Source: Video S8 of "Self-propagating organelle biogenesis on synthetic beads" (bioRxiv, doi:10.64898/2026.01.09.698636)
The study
The authors inject 1 µm streptavidin magnetic beads coated with anti-GFP nanobody into early (syncytial) Drosophila embryos, so that the beads capture a chosen GFP-tagged centrosome assembly protein. A magnet draws the beads to the embryo cortex, where they can be compared with the embryo's own centrosomes during the rapid, near-synchronous nuclear cycles.

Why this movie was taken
It is part of the functional description of beads carrying Sas-6 and Ana2. The living embryo expresses Sas-6-GFP and Ana2-GFP (both green; they label beads and centrioles) and Jupiter-mCherry (magenta, microtubules). Single merged panel, spinning-disk confocal, maximum projection. Black asterisk: a bead. Cyan asterisk: an object the authors follow. White arrowheads are not explained in this legend; in companion movies they mark endogenous centrosomes. The printed clock (min:s) runs from -18:00 to 04:30, about 30 s per frame; zero is a moment chosen by the authors, about 25-35 min after injection. Scale bar 5 µm.

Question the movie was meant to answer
How do the beads, any small green objects near them and the surrounding microtubules behave over time, compared with the embryo's own centrosomes and spindles?

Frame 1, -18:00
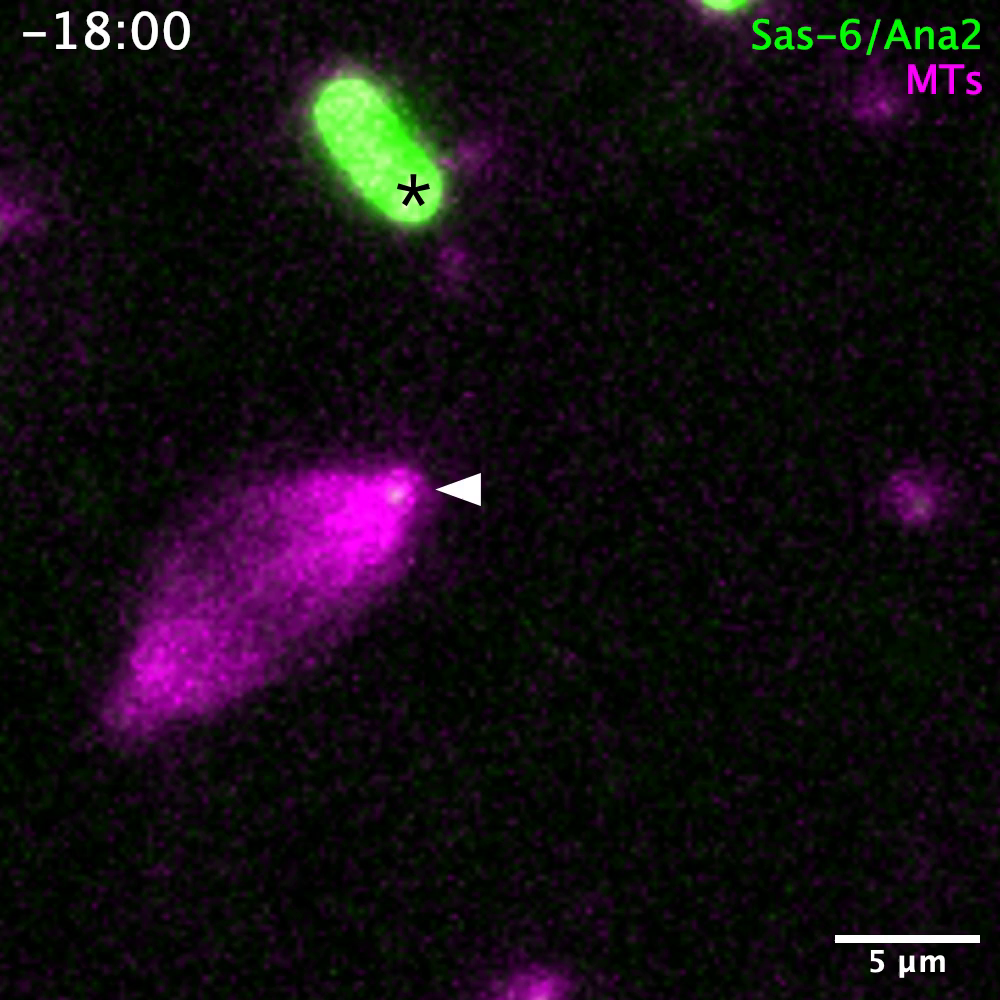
This is a syncytial *Drosophila* embryo, where nuclei divide in a shared cytoplasm and centrosomes organise their spindles. Normally, Sas-6 and Ana2 (the fly STIL homologue) help build the ninefold cartwheel of each new centriole, once per cycle beside an existing one under Plk4 control. Mature centrioles then recruit pericentriolar material, which nucleates microtubules. The experiment asks what happens when these two proteins are concentrated on an artificial surface: can beads organise microtubules, or give rise to small centriole-like bodies that do so?

The cytoplasm is now in mitosis. Jupiter-mCherry shows a bipolar spindle about 14 µm long, densest toward its poles. With chromosomes unlabelled, I cannot separate metaphase from early anaphase. The arrowheaded pole carries a compact Sas-6/Ana2 focus, as expected of an endogenous centrosome; the opposite pole shows no clear focus, perhaps because it lies deeper.

The beads have captured far more Sas-6/Ana2 than that centrosome holds. The continuous rod, about 6 µm long, is probably several 1 µm beads in a row. Yet it has no aster, only faint microtubule patches nearby, so abundant cartwheel protein is not matched by microtubule organisation here. Away from the spindle, a small microtubule cluster surrounds a weak Sas-6/Ana2 signal; its origin is unclear.

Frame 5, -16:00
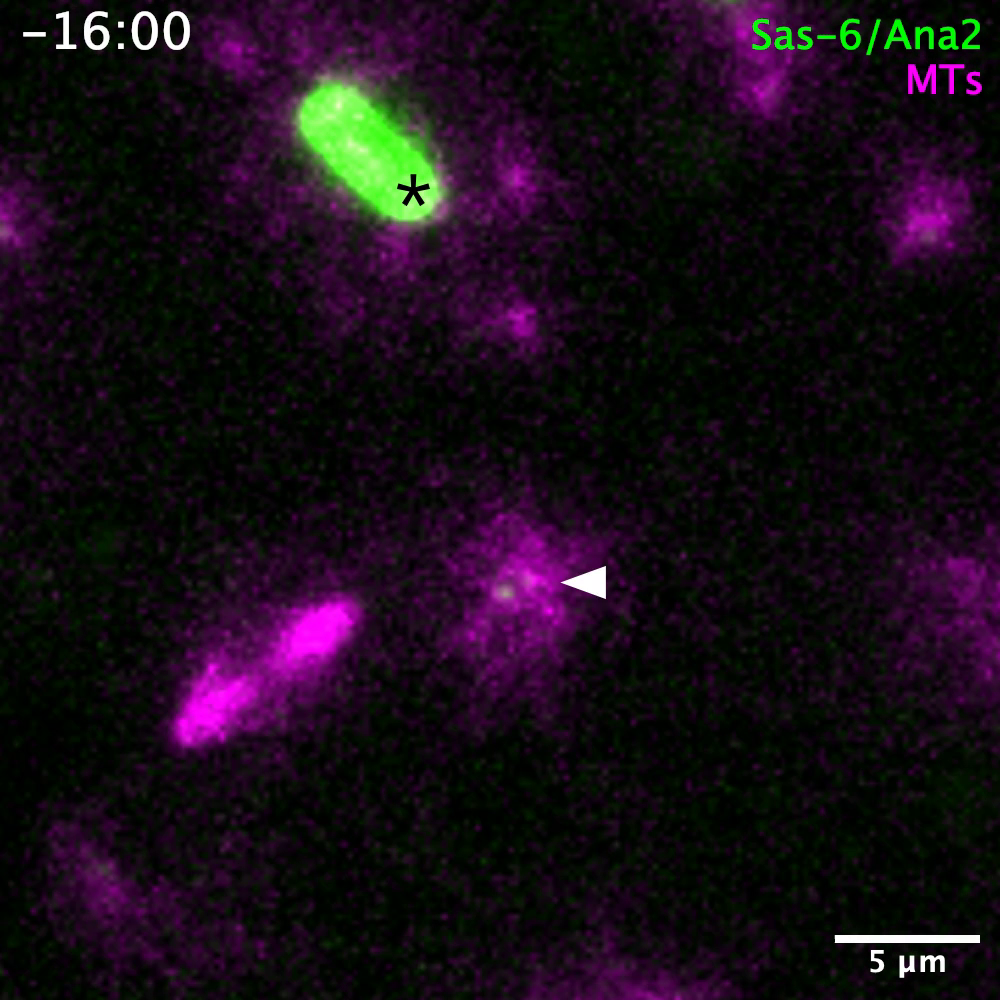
The embryo is leaving mitosis. The poles, about 13 µm apart at -18:00, reach about 17 µm by -16:30 as the spindle narrows and bows; its microtubules then reorganise within 30 s. This fits anaphase B and telophase, probably driven by falling Cdk1 activity and sliding of antiparallel microtubules. What remains at -16:00 is a central-spindle remnant: two dense Jupiter-labelled bundles separated by a dimmer gap, probably the midzone overlap. Because the nuclei share cytoplasm, this remnant need not mark a cell division.

The arrowheaded centrosome has lost its dense spindle connection and now carries a broad, loose aster. Its Sas-6/Ana2 signal already resolves into a stronger and a weaker focus about 0.9 µm apart, so its centrioles are beginning to separate while the midzone still stands. The opposite pole has a fainter aster with a hint of a focus, supporting the idea that its centrosome was simply deeper.

The isolated microtubule clusters spread too, some around weak Sas-6/Ana2 signal, so they respond to the same cytoplasmic change. Jupiter signal also strengthens around the bead rod, as diffuse haze and patches, but no aster centres on it.

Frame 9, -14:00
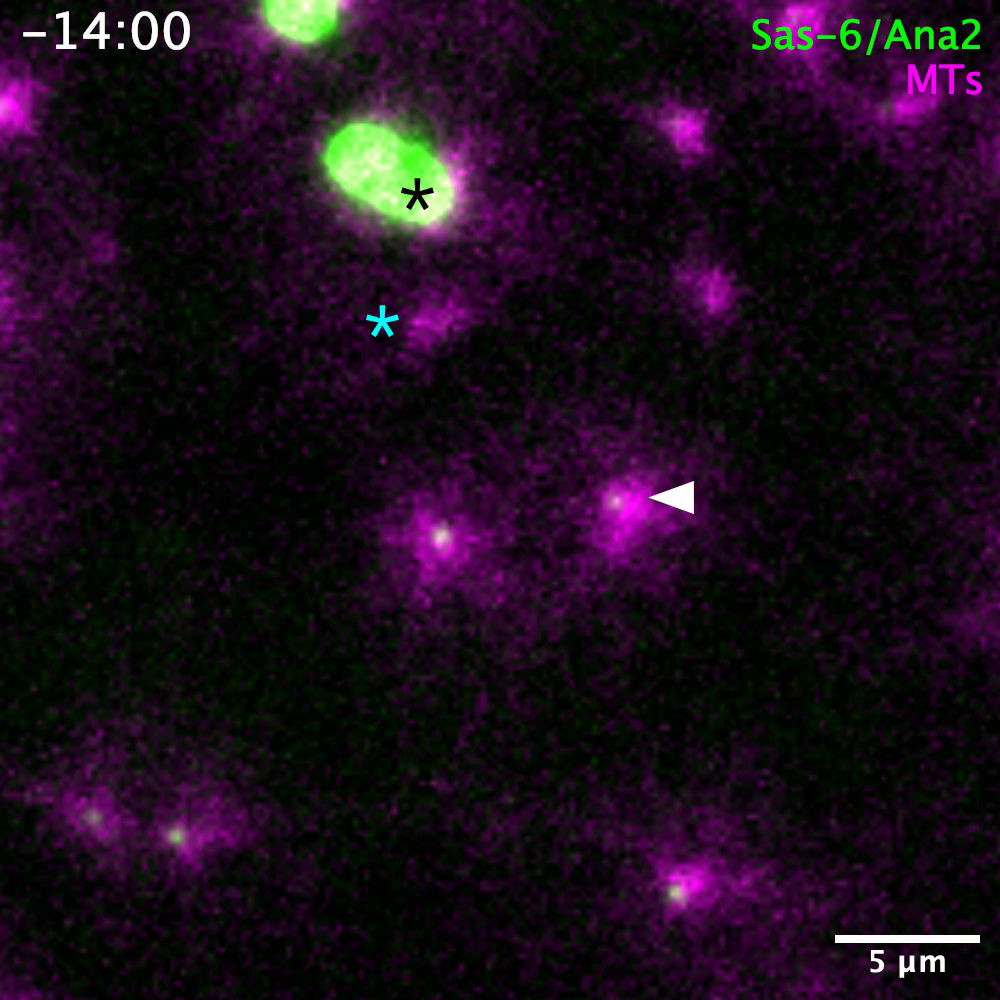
The embryo's centrosomes are splitting as mitosis ends. The arrowheaded centrosome's two Sas-6/Ana2 foci open from about 0.9 µm at -16:00 to 1.5 µm at -15:30 and 6 µm at -14:00, roughly 3 µm/min. The opposite pole also yields a pair, confirming a centrosome there. Each pair is probably a disengaged mother and daughter, pushed or pulled apart by microtubule motors or cortical flow. At first microtubules favour the arrowheaded focus; its partner gains a clear aster by -14:30, as expected if the former daughter is acquiring pericentriolar material. Meanwhile the central spindle fades away.

The bead rod breaks, releasing a rounded piece, which supports its being several beads. The remainder takes on more Jupiter signal and its asterisked end carries a fringe, but still no radial aster. Beside the cyan asterisk, a microtubule patch that condensed out of the haze just beneath the beads between -15:30 and -15:00 now lies about 3-4 µm away. It has no distinct Sas-6/Ana2 focus yet, so bead origin is unproven. Neighbouring clusters also move away from the beads, so cytoplasmic flow could contribute.

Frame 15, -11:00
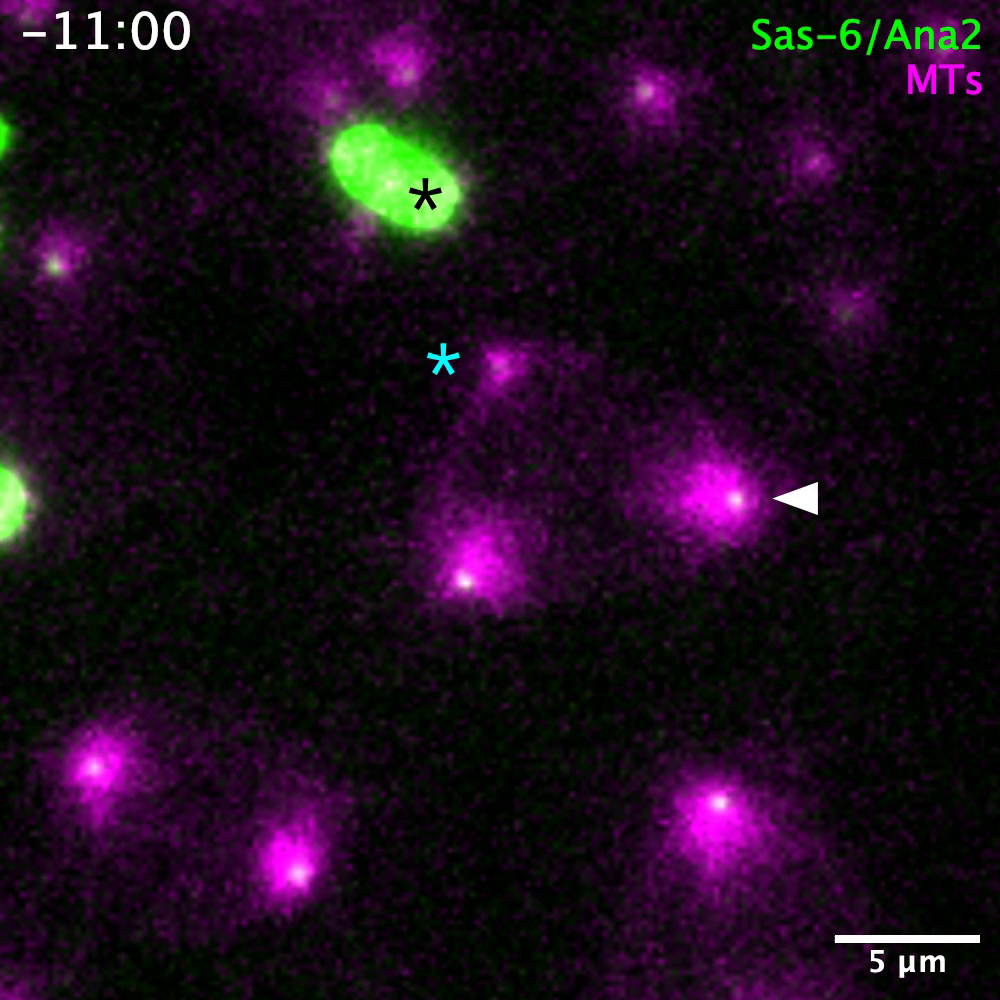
The embryo is passing from interphase into its next mitosis. The arrowheaded centrosome and its partner move from about 6 to 10 µm apart, more slowly than before, as they take positions on opposite sides of a nucleus. A faint microtubule rim outlines that nucleus at -11:30. Within the next 30 s, Jupiter-labelled microtubules thicken sharply on the nuclear side of all the centrosomes in view, probably as Cdk1 rises, the nuclear envelope opens and spindle assembly begins.

The cyan-asterisked cluster moves with this nucleus and now lies at its rim as a third corner, with faint microtubule arcs running toward the two centrosomes. A weak Sas-6/Ana2 signal appears in it, about a quarter of a centrosome's, and its microtubules strengthen much less.

The bead fringe becomes a discrete body. At -13:00 it already holds a distinct Sas-6/Ana2 focus and its own microtubule cluster at the bead edge, then travels from about 3 to 8.5 µm from the asterisked bead by -11:00. The fringe grew in place with nothing arriving from outside, so release of a centriole-like body is well supported. Jupiter signal at the remaining beads roughly halves over the same interval, still without an aster.

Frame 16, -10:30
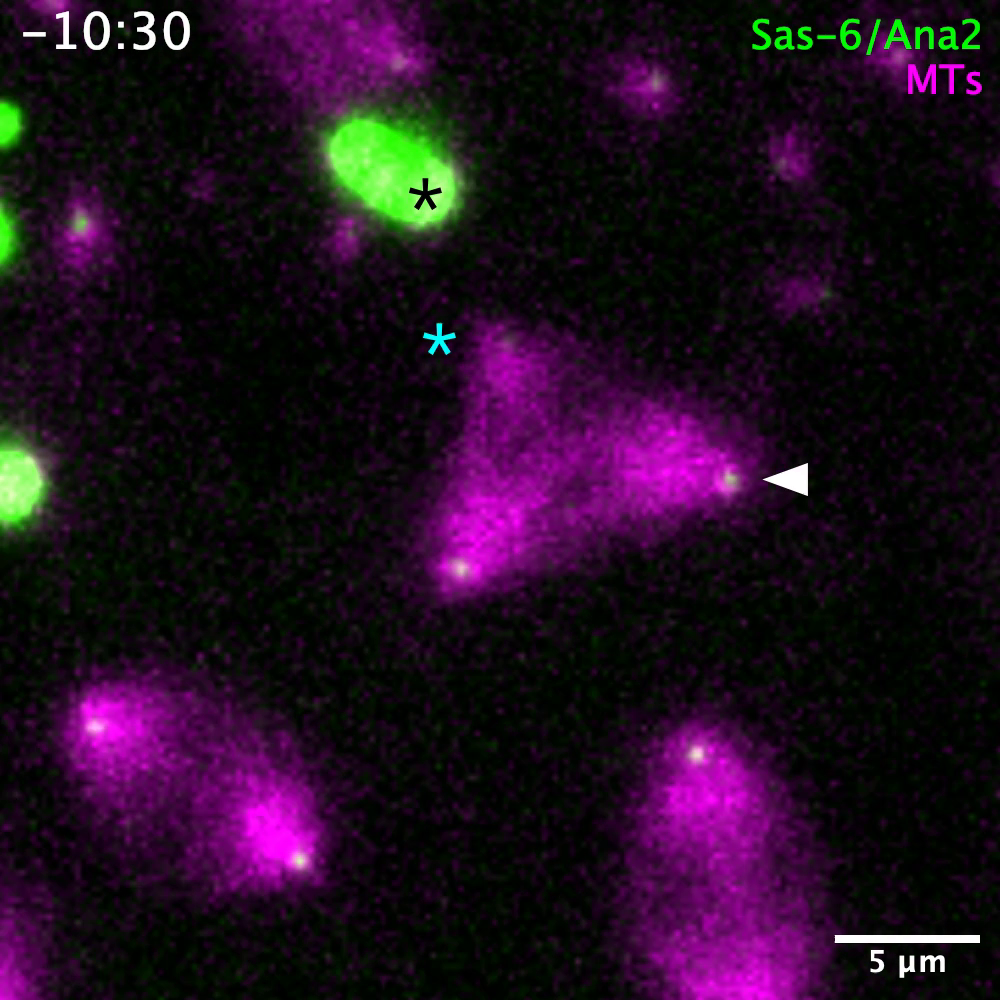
The nuclear envelope has probably become permeable, letting tubulin and assembly factors reach the chromosomes. Jupiter-labelled microtubules now fill the space that was dark 30 s ago. Neighbouring centrosome pairs change at the same time, but they build two-ended arrays, whereas this nucleus builds a three-cornered one.

Its two endogenous centrosomes stay about 10 µm apart and head the denser arms. The cyan-asterisked body heads the third, about 8-9 µm from each. Its compact cluster has opened into a cone that joins the shared array, so it is now acting as an extra spindle pole, though with fewer microtubules and only a faint Sas-6/Ana2 signal.

Clusters away from nuclei stay small, and several dim. Proximity to chromatin, probably through Ran-GTP and microtubule capture, may therefore have helped recruit this body. The beads still organise no aster; the haze beside them probably belongs to another nucleus. The pole's bead origin remains unproven.

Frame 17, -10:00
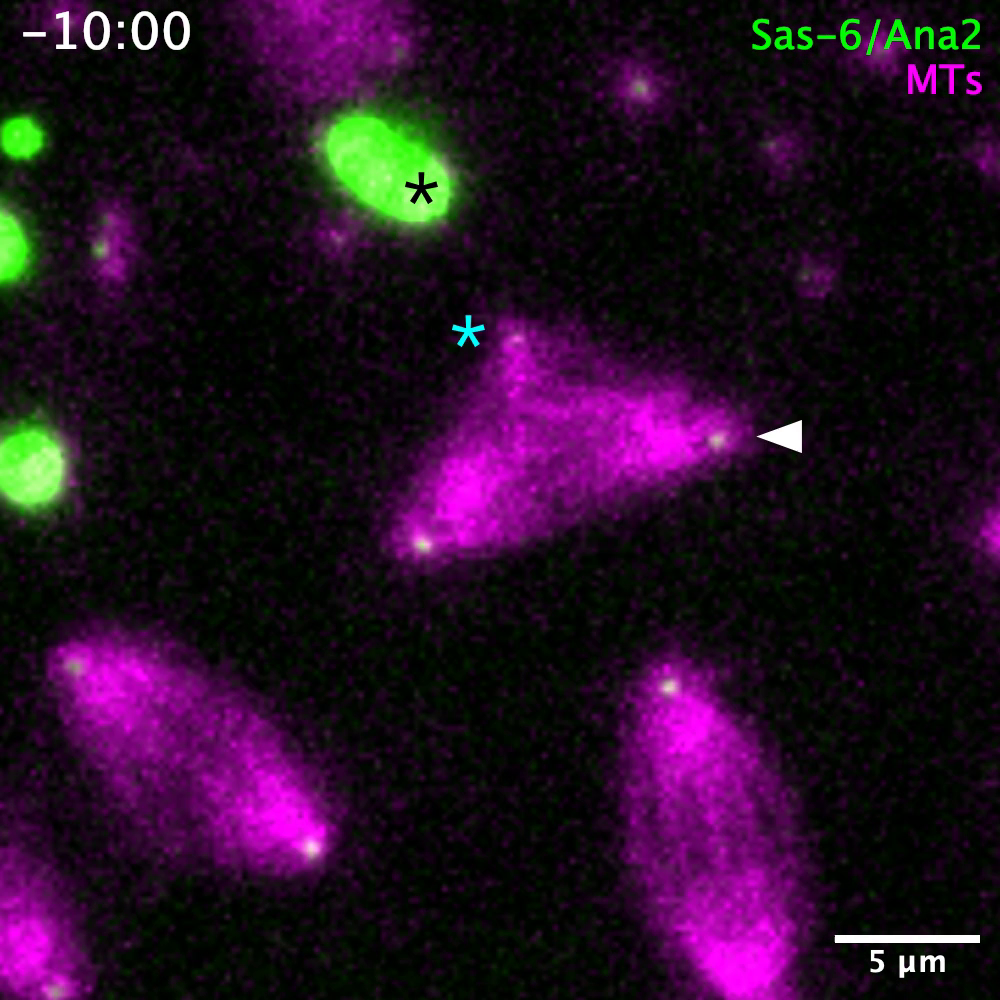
The nuclei are turning their post-breakdown microtubule arrays into spindles. A neighbouring nucleus sets the normal pattern: its centrosomes move from about 8.5 to 10.5 µm apart while fibres fill the space between them, probably through outward sliding of overlapping microtubules and capture by chromosomes. At the three-cornered nucleus, the two endogenous centrosomes separate less, from about 9.8 to 10.7 µm. Their densest Jupiter-labelled microtubules now lie 1-2 µm inward of the Sas-6/Ana2 foci, facing the probable chromosome region.

The cyan-asterisked pole remains connected and sharpens. Its broad cone narrows into a bundle ending at a compact, clearer Sas-6/Ana2 focus, consistent with motors such as dynein or Ncd gathering minus ends, though a change in focal depth could also sharpen it. Its distance from the main axis falls from about 7 to 5.6 µm, mostly because that axis shifts toward it, so the spindle flattens but is still tripolar. Free clusters stay small and the beads still lack asters.

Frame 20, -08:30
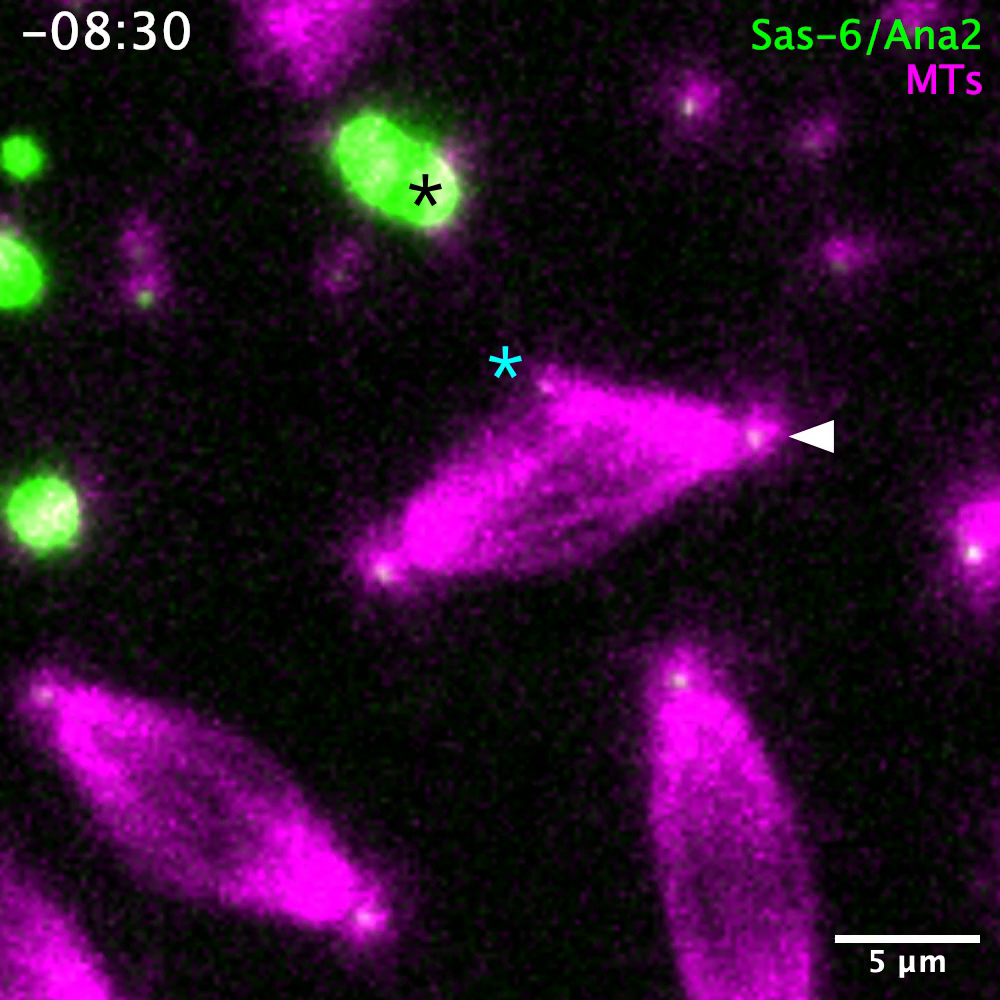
The nuclei are building metaphase-like spindles, and the extra pole is being drawn into one. Its two endogenous centrosomes separate from about 10.8 to 13.6 µm, almost matching the bipolar neighbour (about 10.4 to 13.6 µm). Both slow after the first 30 s as they near the 14 µm spindle of the previous mitosis. Outward sliding is therefore probably coming into balance with inward forces, and the third pole does not visibly hinder elongation.

The cyan-asterisked body moves from about 5.6 to 4.5 µm off the main axis in the first 30 s, then only to about 4.2 µm. Its protruding bundle shortens into a shoulder, still tipped by a faint Sas-6/Ana2 focus. Jupiter-labelled microtubules now form a dense band from it to the arrowheaded pole, while the opposite flank stays sparser, showing distinct fibres. Cross-linking and minus-end motors probably pull the minor pole in, but it has not merged.

Several free clusters brighten modestly; the beads still have no aster.

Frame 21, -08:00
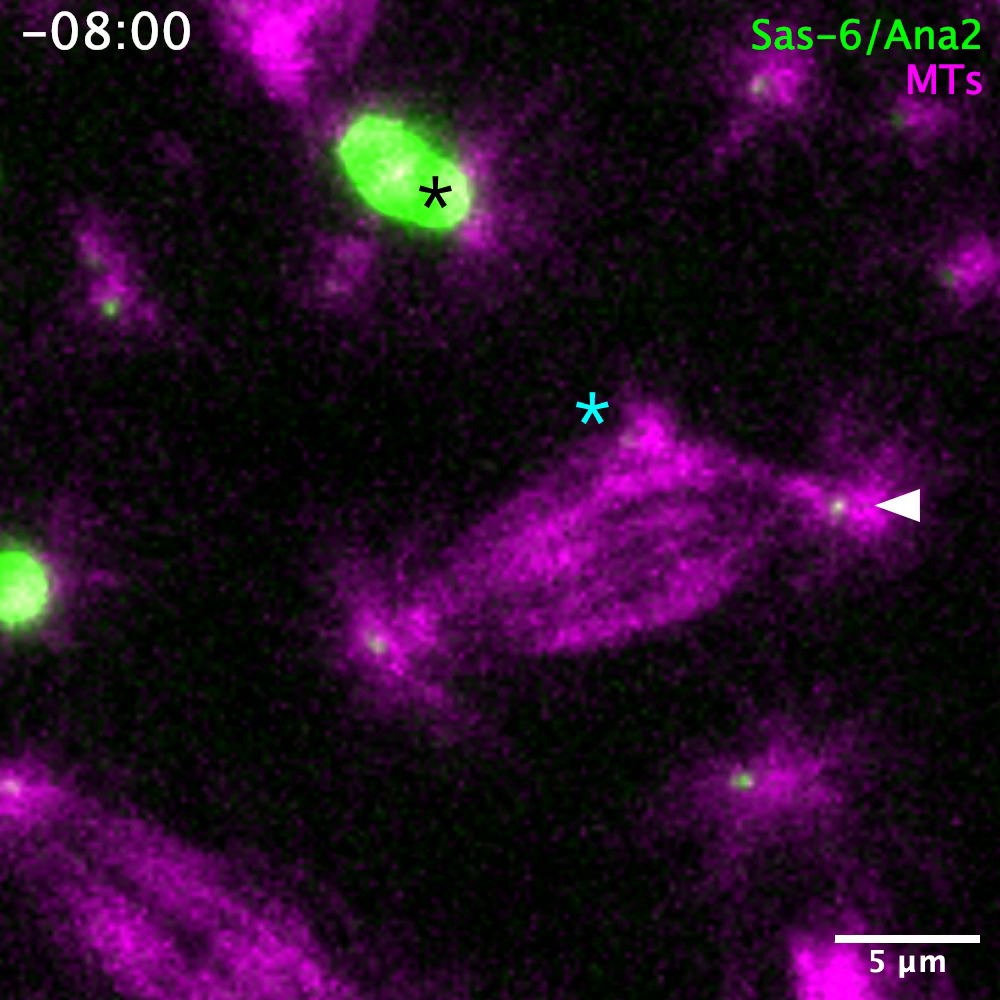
The nuclei are entering late anaphase together. In the tripolar spindle, the two endogenous centrosomes separate from about 13.6 to 16.6 µm in 30 s, after nearly stalling. This abrupt lengthening fits anaphase B, probably triggered as APC/C activity lowers cyclin-Cdk1 and lets outward sliding dominate, perhaps aided by pulling on astral microtubules. The dense Jupiter-labelled microtubules near both poles disperse, leaving a fibrous central body and looser asters. A neighbouring spindle pole changes in the same way.

The cyan-asterisked pole does not merge: it stays about 4.2 µm off the main axis, so the inward movement described earlier has stopped. It remains about 7.5 µm from the arrowheaded centrosome while its distance from the opposite centrosome grows from about 8.6 to 11.3 µm. It is therefore moving with the arrowheaded side, with a thin bundle still running toward that centrosome. Whether it captured chromosomes is unknown.

Several free clusters broaden, as at the previous mitotic exit. The bead's fringe also spreads, but remains one-sided rather than a centred aster.

